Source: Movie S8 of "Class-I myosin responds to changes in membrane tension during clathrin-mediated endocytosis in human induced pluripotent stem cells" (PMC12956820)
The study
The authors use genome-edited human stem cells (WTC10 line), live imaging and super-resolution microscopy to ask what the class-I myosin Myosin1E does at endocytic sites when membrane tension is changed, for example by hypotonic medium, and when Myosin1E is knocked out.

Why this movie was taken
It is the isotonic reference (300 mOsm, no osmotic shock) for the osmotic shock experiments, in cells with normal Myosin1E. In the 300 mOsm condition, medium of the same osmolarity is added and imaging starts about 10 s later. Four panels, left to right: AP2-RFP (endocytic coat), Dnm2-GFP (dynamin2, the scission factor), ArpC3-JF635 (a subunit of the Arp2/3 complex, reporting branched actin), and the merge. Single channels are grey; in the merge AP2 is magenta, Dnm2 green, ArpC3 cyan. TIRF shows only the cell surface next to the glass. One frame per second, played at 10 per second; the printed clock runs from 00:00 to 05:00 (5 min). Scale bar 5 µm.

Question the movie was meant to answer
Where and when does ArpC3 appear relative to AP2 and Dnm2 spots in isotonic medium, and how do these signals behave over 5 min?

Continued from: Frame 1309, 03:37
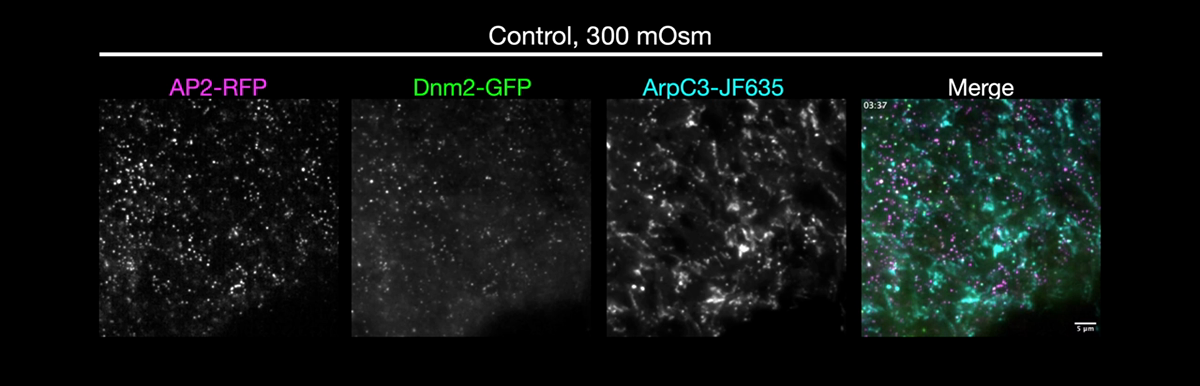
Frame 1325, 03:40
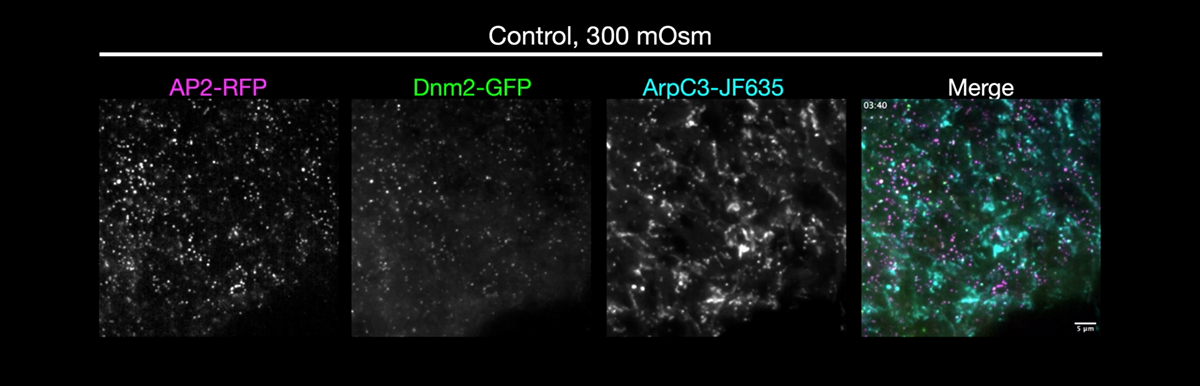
The cells hold their coats and cortical branched actin essentially unchanged over these 3 s. The large ArpC3 patch keeps its compact body and the open ring above it, and the ribbon and the fan-shaped patch keep their outlines. The opening of the ring and thinning of the ribbon seen by 03:37 are therefore slow processes, probably the net result of many Arp2/3 branching and debranching events over tens of seconds. The diffuse ArpC3 signal rises at about 03:38 and falls back by 03:40 with no structural change, so it does not report assembly.

To the right of the large patch, a short row of separate, pit-sized ArpC3 dots also persists. These could be actin at individual endocytic sites or small cortical foci; their stability over 3 s fits either. Most AP2 spots, including the marginal cluster, and the brighter Dnm2 spots remain, so this interval adds no scission event or recruitment order.

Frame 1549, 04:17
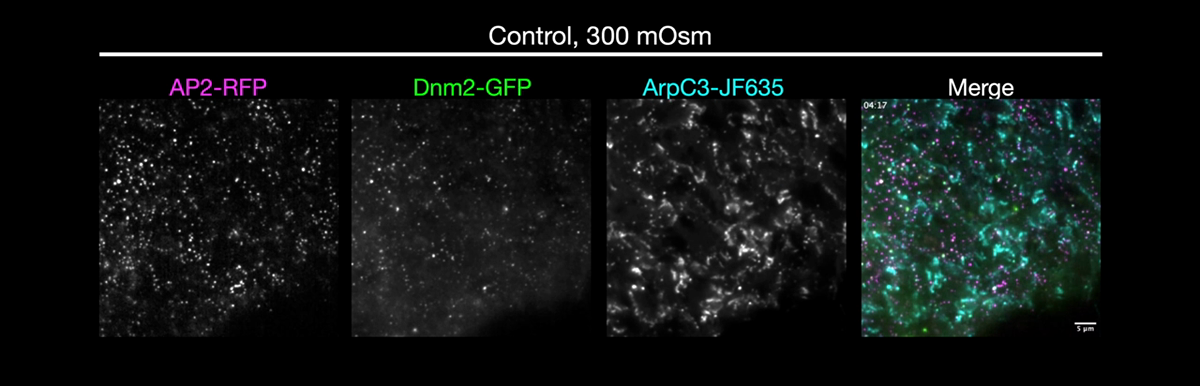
A coat between the AP2-rich group and the ribbon runs through most of a late endocytic sequence. AP2 is already there when Dnm2 and a small ArpC3 spot beside it rise together from about 03:52. Dnm2 is brightest at about 04:04–04:08 and is falling by 04:17, with AP2 starting to weaken. Branched actin and dynamin arrive together on an established coat, as expected when actin helps drive the last inward bending. At one corner of the marginal AP2 cluster, ArpC3 and then Dnm2 also build, but AP2 stays.

The compact body of the large ArpC3 patch shrinks from about 03:45 and opens into a thinner, curved band by 04:17, probably because debranching outpaces nucleation. The fan-shaped patch brightens until about 03:58, then hollows into a ring, while short ArpC3 bars to its right strengthen.

A Dnm2 signal with no AP2 appears beside the fan-shaped patch as a broad blur by about 03:50, then sharpens and brightens by 04:17. Dynamin recruited to a pit would be expected as a growing point on an existing coat, so this is more likely a dynamin-bearing structure inside the cell moving toward the glass.

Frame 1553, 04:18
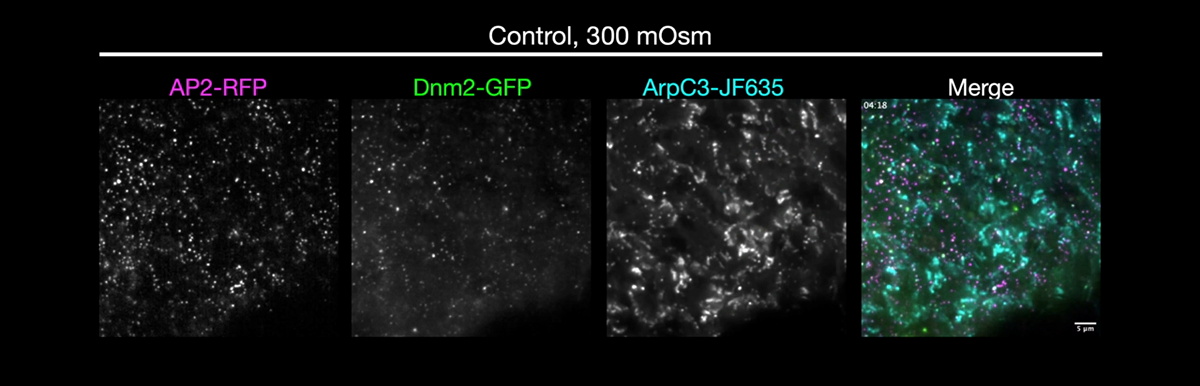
The cells hold their coats and cortical branched actin essentially unchanged over this single second. What remains of the large ArpC3 patch's compact body keeps its curved band and trailing foci, with the open ring above it. The short bars to the right of the fan-shaped patch also keep their outlines. The dismantling and new growth seen by 04:17 therefore proceed over many seconds, probably as the net result of many small Arp2/3 branching and debranching events. ArpC3 haze rises across the field without any structural change, so it does not report assembly.

The Dnm2 signal beside the fan-shaped patch stays in place, still without an AP2 partner. One second of stability neither supports nor weakens the idea that it is an internal structure that has approached the glass. The AP2 panel holds one exposure across this second; in the merge the AP2 spots, including the marginal cluster, persist. No scission or recruitment order can be read.

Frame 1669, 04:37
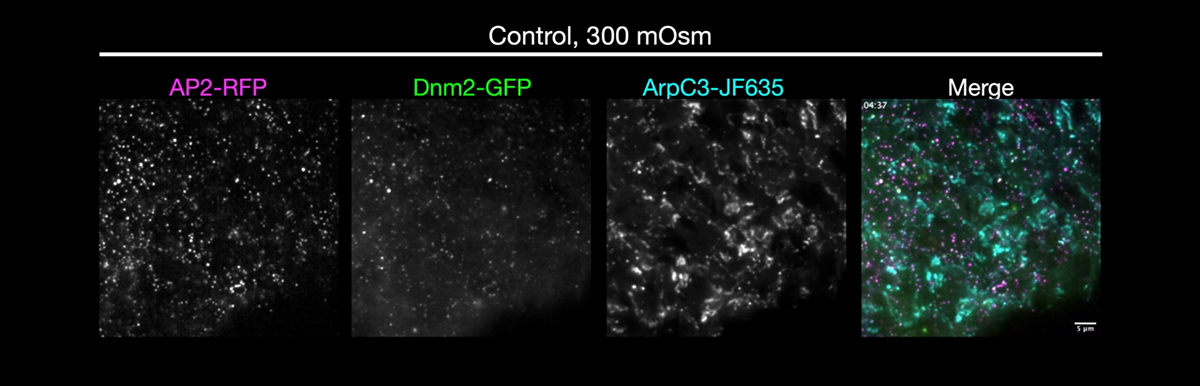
Two coats lose dynamin and AP2 together with a small pulse of branched actin. Beside a growing ArpC3 patch in the lower middle of the field, the strong Dnm2 spot is highest at about 04:25 and almost gone by 04:37. Its AP2 has fallen to about half by 04:25 and keeps fading, and a small adjoining ArpC3 spot brightens with the dynamin peak and then dims. That matched sequence fits scission with actin assembled at the end. The coat between the AP2-rich group and the ribbon likewise loses its remaining Dnm2 and AP2 by about 04:24–04:28.

In the upper left, two Dnm2 spots stand out by 04:37 on AP2 spots. One, on a coat already there at 04:18, gains Dnm2 from about 04:24, and ArpC3 beside it strengthens several seconds later, by about 04:36. The AP2-free Dnm2 signal beside the fan-shaped patch dims after 04:18 but is still there at 04:37.

The paired ArpC3 bars thin into a zigzag, and the large patch regains some of its bright lower body, so Arp2/3 nucleation has probably caught up there. The marginal AP2 cluster persists.

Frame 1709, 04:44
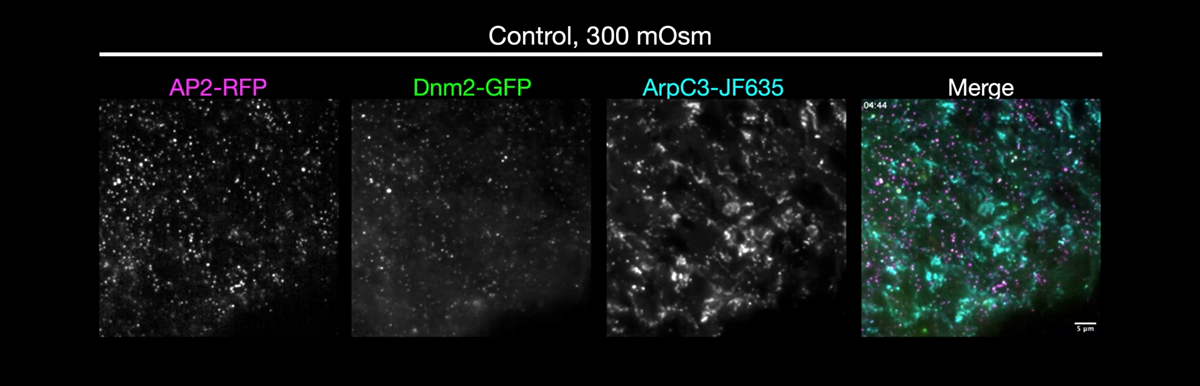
Dynamin is being lost from one coat and gained abruptly at neighbouring ones. Above the fan-shaped ArpC3 patch, a bright Dnm2 signal on an elongated AP2 spot weakens steadily, and AP2 only begins to dim. Dynamin may be dispersing without cutting, or one of two unresolved coats may be finishing. Just beyond it, a close pair of established AP2 spots gains Dnm2 sharply at about 04:40–04:42 and holds it to 04:44. Branched actin between these two coats was stronger before and keeps fading as dynamin rises, so here an ArpC3 pulse comes before the dynamin surge rather than with it, unless that actin was cortical.

In the upper left, the two Dnm2 spots noted at 04:37 both persist. One still gains Dnm2 while ArpC3 beside it rises and its AP2 starts to weaken, which fits a pit near its final stage.

The AP2-free Dnm2 signal beside the fan-shaped patch brightens again until about 04:40 and then fades to a faint blur by 04:44, consistent with an internal structure moving away from the glass. Cortical Arp2/3 networks and the marginal AP2 cluster barely change.

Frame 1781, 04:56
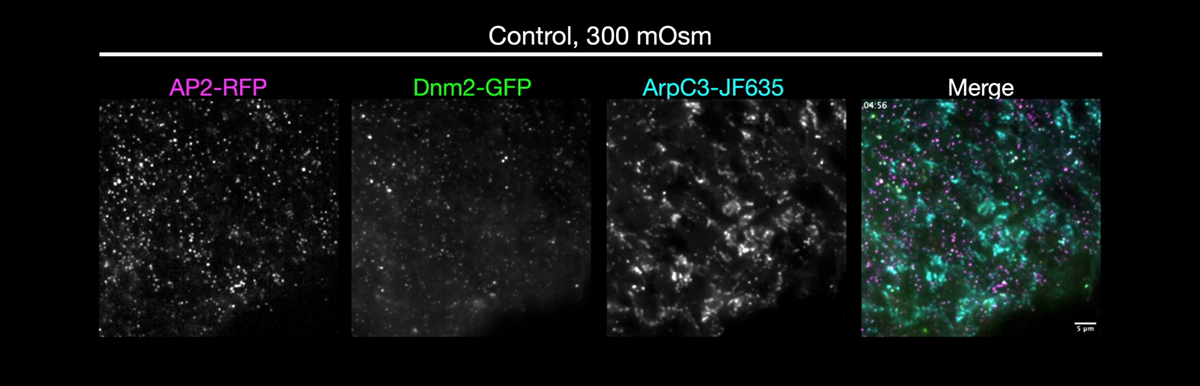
One coat in the upper left now shows the expected late sequence. On it Dnm2 stays at its highest until about 04:52 and then falls, ArpC3 beside it peaks at about 04:52, a few seconds after dynamin reached its plateau, and AP2 weakens as dynamin leaves. The order on this coat is AP2, Dnm2, then ArpC3 within seconds, ending in what is probably scission under way. On the elongated AP2 spot above the fan-shaped patch, AP2 now also shrinks, leaving a smaller, AP2-dominated spot by 04:56. One coat of an unresolved pair may have finished there, leaving its neighbour, but the loss is gradual and incomplete.

The neighbouring close pair keeps strong Dnm2, about 15 s after it rose, with AP2 still present. A new small ArpC3 spot strengthens beside one of the two from about 04:48, so these coats are probably late but not yet cut, and branched actin may be assembling there again.

The large ArpC3 patch keeps its ring and lower body, and the marginal AP2 cluster persists, with Dnm2 and ArpC3 rising at one of its corners. Coats still turn over asynchronously, with no field-wide response.

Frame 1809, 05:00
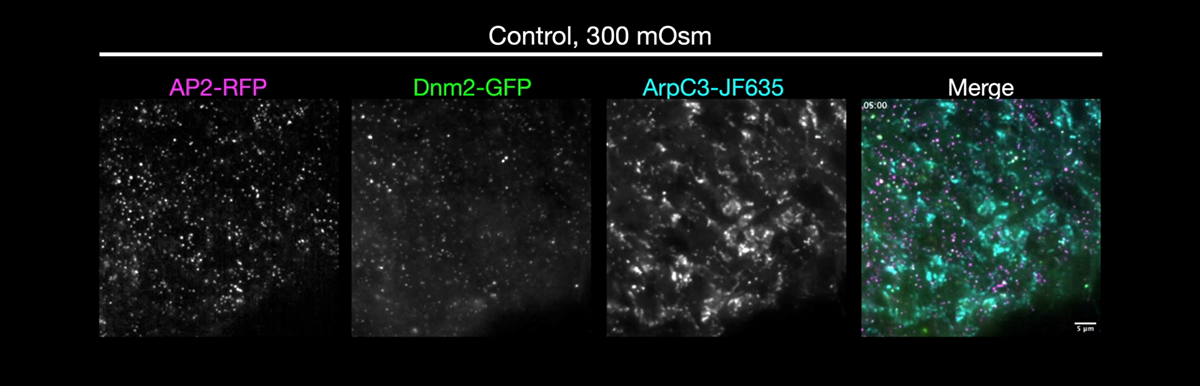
The cells end the recording with cortical branched actin essentially unchanged over these 4 s, while one coat sheds dynamin. In the upper left, the coat whose Dnm2 had begun to fall loses about a quarter more, and its ArpC3 falls too, so a pit has probably been cut there or dynamin is dispersing. The close pair above the fan-shaped patch still carries strong Dnm2, about 20 s after it rose, and the ArpC3 spot beside one of them keeps strengthening. The AP2 panel has jumped back to its opening frame at 05:00, so coats must be read from the merge, where AP2 persists at the pair and in the marginal cluster. ArpC3 haze rises at about 04:57 and again at 05:00 without structural change.

Over five minutes in isotonic medium, the system behaves as an asynchronous steady state. Individual coats gain and lose dynamin one by one, and larger Arp2/3 networks reshape locally over tens of seconds. Across many coats that lose AP2 after a dynamin peak, ArpC3 on average rises during the 10–15 s before that peak, is highest within about 2 s after it and falls as the coat leaves. Single sites vary, and most show no clear ArpC3 gain.

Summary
These stem cells take up membrane through many clathrin-coated pits at once. AP2 marks coats, Dnm2 is expected to peak as necks are cut, and branched actin is expected to help bend membrane inward late. At 00:00 the coats already looked mixed in age, and most ArpC3 lay in cortical ribbons and patches much larger than a pit. Over five minutes in isotonic medium the number of coats stayed nearly constant while the coats themselves turned over: of the early AP2 spots about 57% were still occupied after 1 min and 25% at the end. Dynamin peaks were spread over the whole recording, with no field-wide response. Single coats ran through matched sequences, for example one near the cell edge at about 02:31–03:06 and one in the lower middle at about 04:10–04:37, in which Dnm2 peaked, AP2 faded and a small ArpC3 spot came and went. The cortical networks reshaped locally: the dense body of the largest patch grew to nearly 6 µm² by about 01:50, shrank slowly to about 4.6 µm² by 02:41, held, and opened into a band by 04:17. Arp2/3 nucleation and debranching probably shifted in balance there, though membrane movement relative to the glass could contribute. The Dnm2 haze declined early, probably largely through bleaching.

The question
ArpC3 lies mostly in cortical networks, and its overlap with AP2 in any one frame is little above chance (about 27% of AP2 spots, against about 22% for shifted positions), so only timing can show recruitment. Aligning 110 coats that lost AP2 soon after a transient Dnm2 peak gives an order: AP2 is present first, Dnm2 and ArpC3 rise together over the last 10–20 s (ArpC3 half-way up about 13 s before the Dnm2 peak), ArpC3 is highest 0–2 s after that peak, and it falls with AP2 over the next 10–20 s. About 30% of these coats show a clear ArpC3 gain, against 6% at the same places at random times. This agrees with late ArpC3 arrival alongside fast dynamin recruitment in similarly edited stem cells [PMC9217951]. Single sites vary: ArpC3 led Dnm2 by tens of seconds at one coat left of the ribbon, followed it in the upper left, and lingered after it elsewhere. Most Dnm2 peaks on AP2 spots were not followed by clear AP2 loss, so in such crowded fields not every peak can be called scission. Over 5 min the system stayed near steady state.

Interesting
First, an AP2 cluster near the cell margin is present throughout, yet single members gain Dnm2 and ArpC3 for tens of seconds (one at about 04:00–04:37) while the cluster's AP2 remains. It could be a long-lived clathrin plaque with pits forming at its edges, or a hot spot where pits form repeatedly. I am confident of its persistence, not its cause; photobleaching recovery of AP2 and super-resolution imaging of clathrin could help separate these.

Second, a Dnm2 signal without AP2 appeared as a blur by about 03:50, sharpened by 04:17, dimmed, brightened again until 04:40 and nearly vanished by 04:44–04:50. It may be an internal dynamin-bearing structure approaching the glass, or clathrin-independent uptake. Confidence is moderate that it is internal; alternating TIRF and widefield imaging with endosome markers would test it.

Third, an isolated ArpC3 spot near the margin lasted about two minutes, from about 00:56 to about 03:00, with neither AP2 nor Dnm2. Branched-actin dots of pit size are therefore not always endocytic. I am confident of the missing partners, less so of what it is; a podosome-like core or a cortical focus are possible, and an F-actin and adhesion marker would test this.

